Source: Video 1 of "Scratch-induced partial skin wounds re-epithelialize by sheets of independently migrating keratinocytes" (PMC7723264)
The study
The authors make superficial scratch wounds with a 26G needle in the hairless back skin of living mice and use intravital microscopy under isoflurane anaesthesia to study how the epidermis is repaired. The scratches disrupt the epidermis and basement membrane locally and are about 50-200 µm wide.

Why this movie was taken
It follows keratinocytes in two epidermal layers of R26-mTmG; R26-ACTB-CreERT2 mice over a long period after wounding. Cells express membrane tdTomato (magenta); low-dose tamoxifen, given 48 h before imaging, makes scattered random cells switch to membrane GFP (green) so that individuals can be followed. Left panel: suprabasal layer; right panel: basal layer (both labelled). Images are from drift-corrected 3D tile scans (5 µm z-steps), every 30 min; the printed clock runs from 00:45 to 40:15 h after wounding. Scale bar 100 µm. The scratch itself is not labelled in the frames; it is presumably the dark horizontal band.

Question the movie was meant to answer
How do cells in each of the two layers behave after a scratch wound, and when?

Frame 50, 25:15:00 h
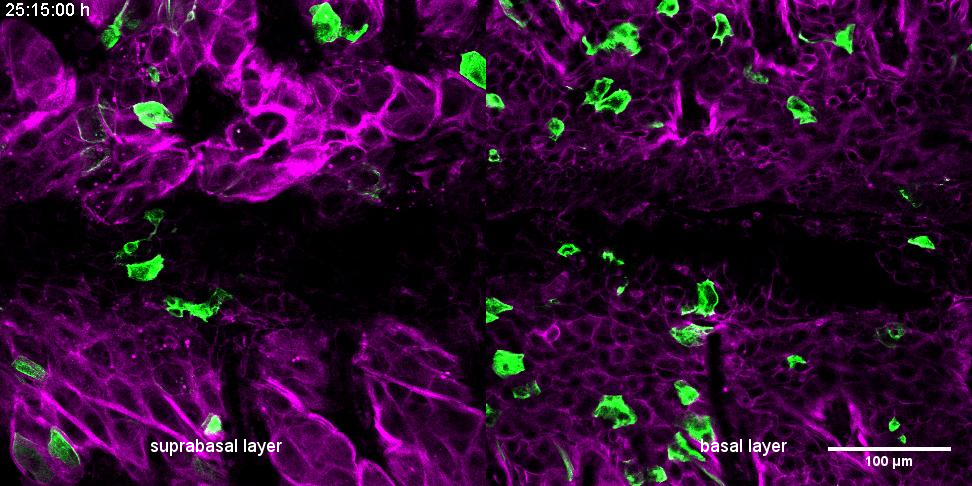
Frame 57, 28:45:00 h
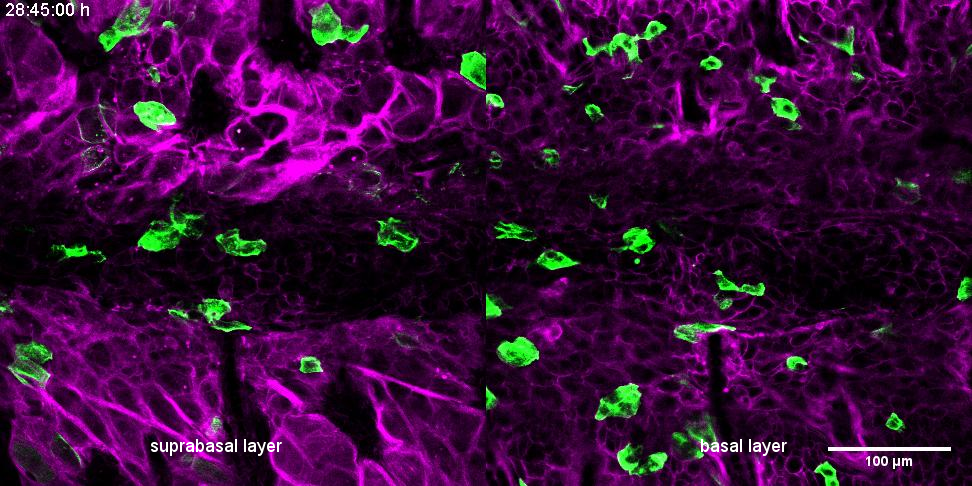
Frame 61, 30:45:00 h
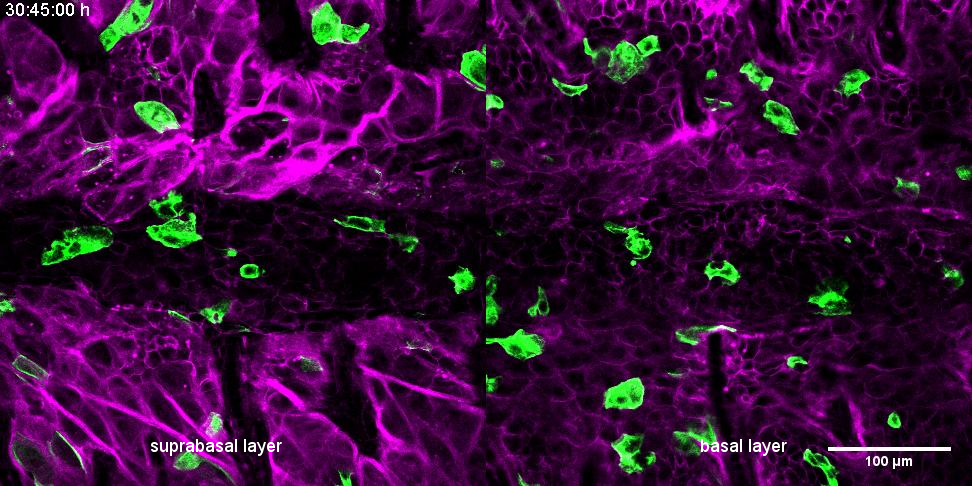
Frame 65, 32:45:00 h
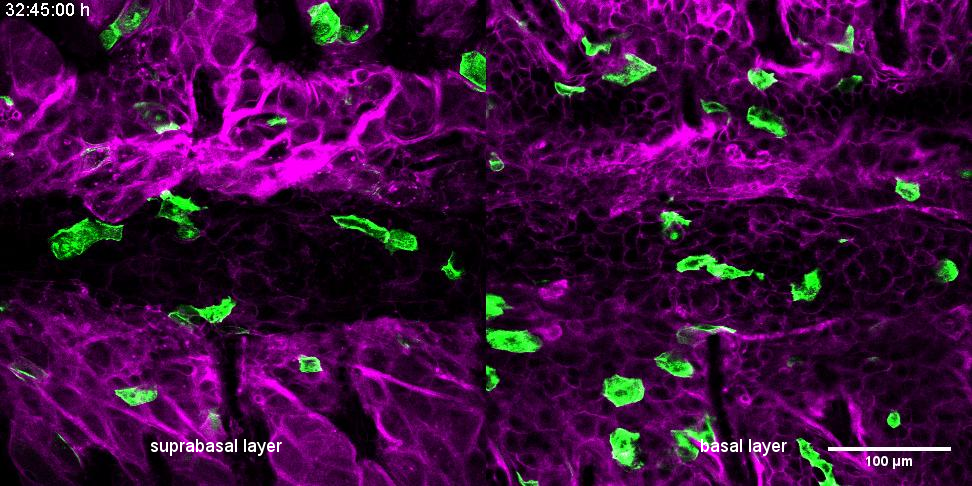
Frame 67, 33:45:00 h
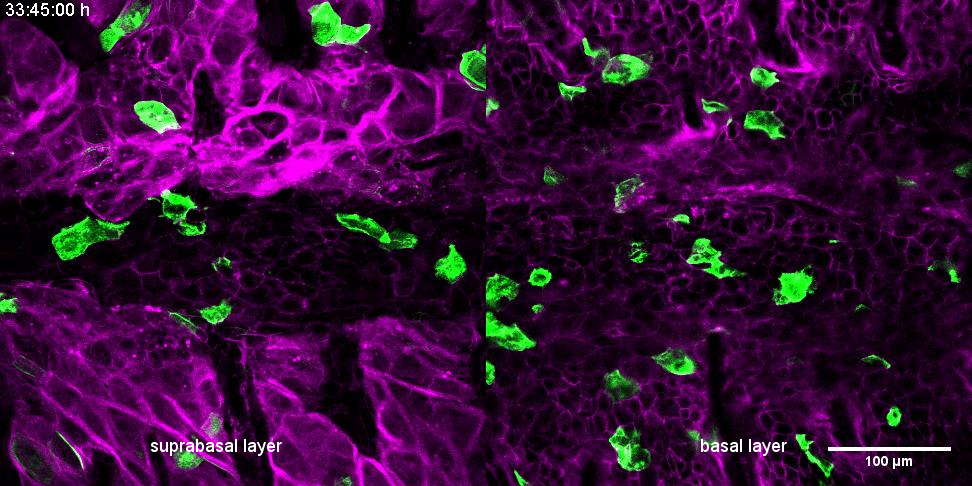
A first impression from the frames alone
A basal cell on the less active side stays put for hours, then moves mainly parallel to the wound once the front has started to cross. Seen: this cell keeps its place from about 17:15 to 23:15, then shifts steadily until 40:15. It covers roughly 50 µm along the wound toward the dark opening and only about 20 µm toward the scratch, while a GFP cell slightly farther from the wound hardly moves. It keeps moving after 36:45, when followers below the scratch have nearly stopped. Inference: the upper basal sheet may be recruited late and steered by local geometry, for example a follicle opening or stationary neighbours, rather than by the shortest path to the gap. Its direction matches the along-wound slide of the cover cell, so a shared tissue flow is possible.

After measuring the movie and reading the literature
One healing skin cell slides sideways, not straight
One labelled basal skin cell near a hair follicle made no headway for about six hours and then slid some 53 µm along a scratch wound and 24 µm toward it; the membranes around it drifted the same way more slowly, but none of four other labelled cells on that side did so mainly sideways, and the cause is untested.

The cause could not be tested: there is one cell, one nearby follicle and one movie at the needed hours.

The path is real. One GFP cell above the scratch is followed from 17 to 39 h. For six hours it makes no headway and its centre even shifts 12 µm away from the wound. From about 23.5 h it slides toward a follicle opening, 52-53 µm along the wound and 24 µm toward it. Fixed follicles stay within 1-2 pixels, so this is not stage drift. It does not clearly outlast the lower followers: it moved farther than 2 of 3 in the last 2.5 h measured. It also swells to about 630 µm2 by threshold, above the paper's basal size limit, so a pair of cells or a flattening cell remains possible.

The first reader's idea of late recruitment holds only as a late speed-up. Two of three upper moving cells were already going toward the wound at 17-23 h, and unlabelled membranes were too, slowly. But the upper sheet does quicken after 24 h, and at 5-11 h it was slower than the lower left sheet.

The idea of a shared flow has mixed support. Membranes around the cell turn leftward from about 27 h at roughly 1 µm/h, and the right part of the gap streams left at about 3 µm/h in two of the windows measured. Seven of eight upper moving tracks have some leftward part. Against it, the cell starts about 3 h earlier and runs about three times faster than its surroundings, and 0 of 4 other labelled cells on its side moved mainly sideways. I give a local drift 0.55 and the cell's own steering 0.3.

Convergence on the follicle from both sides is unlikely: flow on its left is weak and most labelled cells there moved away from it.

Sideways-dominant paths are a minority elsewhere: 39 of 395 moving nuclei in Video 4; Video 3 shows detours at a follicle.

The paper already reports early movement, jamming, entry after 20 h, individual motion in a collective sheet and follicle bypass, and Fig 2H seems to plot sideways tracks. Variable shared direction is known in keratinocyte culture. What is left as new is one cell's late sideways path. Interest is low.

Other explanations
1. Upper sheet recruited only late (first reader): about 0.1 in strict form. Against: in frames 34-46, 2 of 3 upper moving GFP tracks with data (4 and 6) went 25 and 19 µm toward the wound, and tiles already read +0.4 to +1.1 µm/h at 17-24 h in all three upper boxes. For: the upper sheet does speed up later (left of A +0.6 at 17-24 h to +2.2 at 30-33 h; far right +0.8 to +1.9), and at 5-11 h it was slower (-0.1 to +0.3) than the lower left sheet (2.6). A late speed-up is therefore real; a late start is not.
2. The cell's own motion or steering by opening A: about 0.3. For: earlier and faster than its surroundings; ends by A's right flank. Against: leftward drift also far right and in the gap. One follicle cannot decide.
3. Stage drift: <0.03.
4. Division, two cells or change of cell: about 0.1. For: two-lobed in frames 44-46, area up 1.7-fold. Against: steps between frames 34 and 78 are small.
5. Wound-ward motion hidden as the lip leaves the plane: about 0.1 as a contributor; little flow at y 160-185 before 32 h; not testable.

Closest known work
PMC7723264 (source, opened): nearest. Same: jam then entry, individual motion in a collective sheet, follicle bypass, sideways tracks apparently in Fig 2H. Left as new: only this one cell's late along-wound path with a weak drift around it.
PMC11023636 (opened, passages): keratinocyte culture; neighbours' shared direction varies, and flux parallel to the wound is treated as balanced. Differs: no follicle, in vitro.
PMC5339881 (opened, passages): tail wounds; passages found do not treat sideways paths or obstacles.
PMC7075903 and PMC6131553 (not opened, abstracts only): swirl-like or long-range coordinated motion in cultured sheets.

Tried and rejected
Patch registration on the track region failed after about frame 64 (correlation about 0.2, 58 px jumps) and edge registration failed late; replaced by short-step tile flow. The first flow picture did not return. Automatic GFP links were checked by eye only for the target; others may join different cells, and cells may count twice in '8 upper movers' (tracks 4, 41 and 55 lie close). Video 4 tracks are automatic, >=10 frames, with a few px of frame jitter along x. My first draft gave 54-55 and 23 µm, said area doubled, and said only this patch was slow; the tables give 52-53 and 24 µm, 1.7-fold, and a patch not clearly slower than left of A.

